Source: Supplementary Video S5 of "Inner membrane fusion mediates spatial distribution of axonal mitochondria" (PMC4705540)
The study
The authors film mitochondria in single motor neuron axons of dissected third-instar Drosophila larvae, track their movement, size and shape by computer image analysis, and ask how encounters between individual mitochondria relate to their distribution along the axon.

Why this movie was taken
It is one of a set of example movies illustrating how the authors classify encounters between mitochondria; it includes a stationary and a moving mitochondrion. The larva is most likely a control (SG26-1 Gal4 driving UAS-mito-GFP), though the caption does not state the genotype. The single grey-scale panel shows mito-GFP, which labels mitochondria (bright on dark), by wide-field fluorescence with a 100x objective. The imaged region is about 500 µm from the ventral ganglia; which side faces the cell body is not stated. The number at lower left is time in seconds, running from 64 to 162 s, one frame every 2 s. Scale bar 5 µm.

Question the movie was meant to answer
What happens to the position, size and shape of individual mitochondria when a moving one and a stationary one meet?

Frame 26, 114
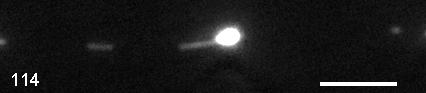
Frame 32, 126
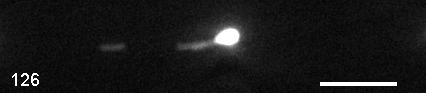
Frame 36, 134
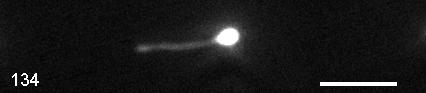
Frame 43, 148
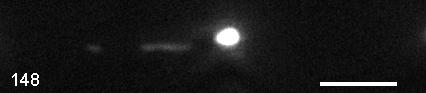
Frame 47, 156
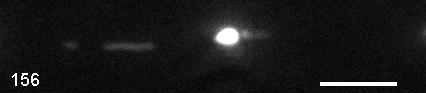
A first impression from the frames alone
Thin neck at the parked body breaks, leaving a short bud that is later gone, as in pulled-tubule fission. Frames show the process base thinning to a dim neck (128-134 s) while the body tapers to a point toward it. At 136-138 s a gap opens and a bud about 0.6 µm long, brighter than the neck, stays on the body. By 148 s the bud is gone and the body edge is rounder. Inference: a motor drew out a membrane-continuous tubule, it was cut, and the stump recoiled. The rounding after the break favours mechanical continuity over simple overlap. Alternatives are the inward-moving end of the hidden distant rod, or an overlapping rod end distorting the saturated outline.

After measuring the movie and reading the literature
A passing mitochondrion's end may mimic a cut
A strand that seems to be pulled from a parked mitochondrion and to snap, leaving a stump, is more simply read as a separate rod sliding past it, with the tip of something else showing for about four seconds, although one glare-filled movie cannot rule out a cut.

What could not be tested comes first: the parked body is saturated, so whether its membrane was continuous with the process cannot be read from this movie, and this is one event in one axon.

Seen. The base of a process beside the body dims from 128 s. At 136-138 s a gap opens and a bud about 0.5 µm long shows in those two frames only. The gap closes at 140-144 s as the rod slides back, and opens for good at 146 s. The bud is gone by 140 s, and the bright core keeps its edge; only the dim rim rounds.

Reading. The process first appeared on the left at 92-96 s as a rod from the right crossed the body, the path drawn in the paper's Fig. S4 kymograph. The rod is already 45-47 px long in the two gap frames, as in the six free frames that follow (45-51 px). Adding this length to its left tip accounts for gap or contact in 6 of 6 frames, 37-42. At 128-130 s it also places the end at the body's edge, and the neck there has the brightness of one ordinary rod. It had looked thicker because other mitochondria overlapped it. So a passing rod is enough, at about 65%.

Against this reading. A cut piece would also keep its length once free, so the rule explains the rejoining but does not exclude a cut. The rod's end is inside the glare through frame 32 and its tip is covered in frames 35-36. The rod left about 10 px longer than it arrived, with about 10% more signal: stretching or transient fusion remains possible, and the authors call the event combined fusion and fission. The bud is brighter than a single rod, appears only with the gap, and its source was not tracked. It may be the rear of a mitochondrion that emerges on the right from 150 s, or a brief tip of the body. Recoil after a cut gets about 15%.

Other movies. Short bright tips beside parked bodies occur in 3 of 3 movies opened, but the counter also takes in passing rods, so this shows only that such tips are common. The full sequence was not sought there.

Source and literature. Fig. 1A and Fig. S4 legends disagree on whether the moving mitochondrion gained or lost 0.25 µm². Pulled-tubule fission is already published in cultured cells (PMC10998583). Nothing here adds to it with confidence; interest is low.

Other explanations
1. Membrane-continuous tubule pulled, cut, stump recoils: about 15%. For: bud timing; rod longer than on arrival. Against: no drawn-out thinning in frames 33-35; the rod's end returns to the body 2 s later; the process appeared on the left in frames 15-17 as the arriving rod passed, so it was not drawn from the body. If the rod had first fused with the body, this last point loses force.
2. Body protrudes a tip for about 4 s without a cut: about 12%. For: short tips are common beside parked bodies. Against: no left-side bud before frame 15 or after frame 42 apart from passing rods.
3. Artefact makes the bud: about 5%. Against: two consecutive frames, core edge moving about 1 px, over 400 in cross-section signal above the late-frame profile. Saturation still hides the body.
Transient fusion and separation at an unseen moment, as the authors classify the event, is compatible with any of these except artefact. Content exchange is untested.

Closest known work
Nearest: PMC10998583 (passages opened). Tail-autotomy fission: a thin tubule protrudes from a mitochondrial body under tension and disconnects at the junction or along the tubule, or retracts. Same as the first reader's proposal. Differs: cultured cells, outer-membrane marker, resolved body. Left as new if the proposal were right: only its occurrence in a larval axon after an encounter, which is not shown.
PMC7478960 (passages opened): KIF5B-driven thin tubules extend from and retract into mitochondria. Differs: tubule origin from the parent is resolved.
PMC4705540 (source, opened): this event as combined fusion and fission, without the neck, gap or bud.
PMC8216566 (search listing only): model of exchange between stationary and moving mitochondria.

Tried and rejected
First profile used a wrong axon line and found no objects; redone on a measured line that recovers isolated rods. Halo brightness varied from 145 to 83 and was not used as evidence. Mass balance was inconclusive: about 29,900 enters and about 26,000 is later free, with saturation hiding the rest. In the additive fit the bud height hit its ceiling (450) in frames 37-38 and the second rod's position was poorly constrained in frames 40-42. The length rule could not be tested before frame 33 or in frames 35-36. The stub counter proved non-specific.

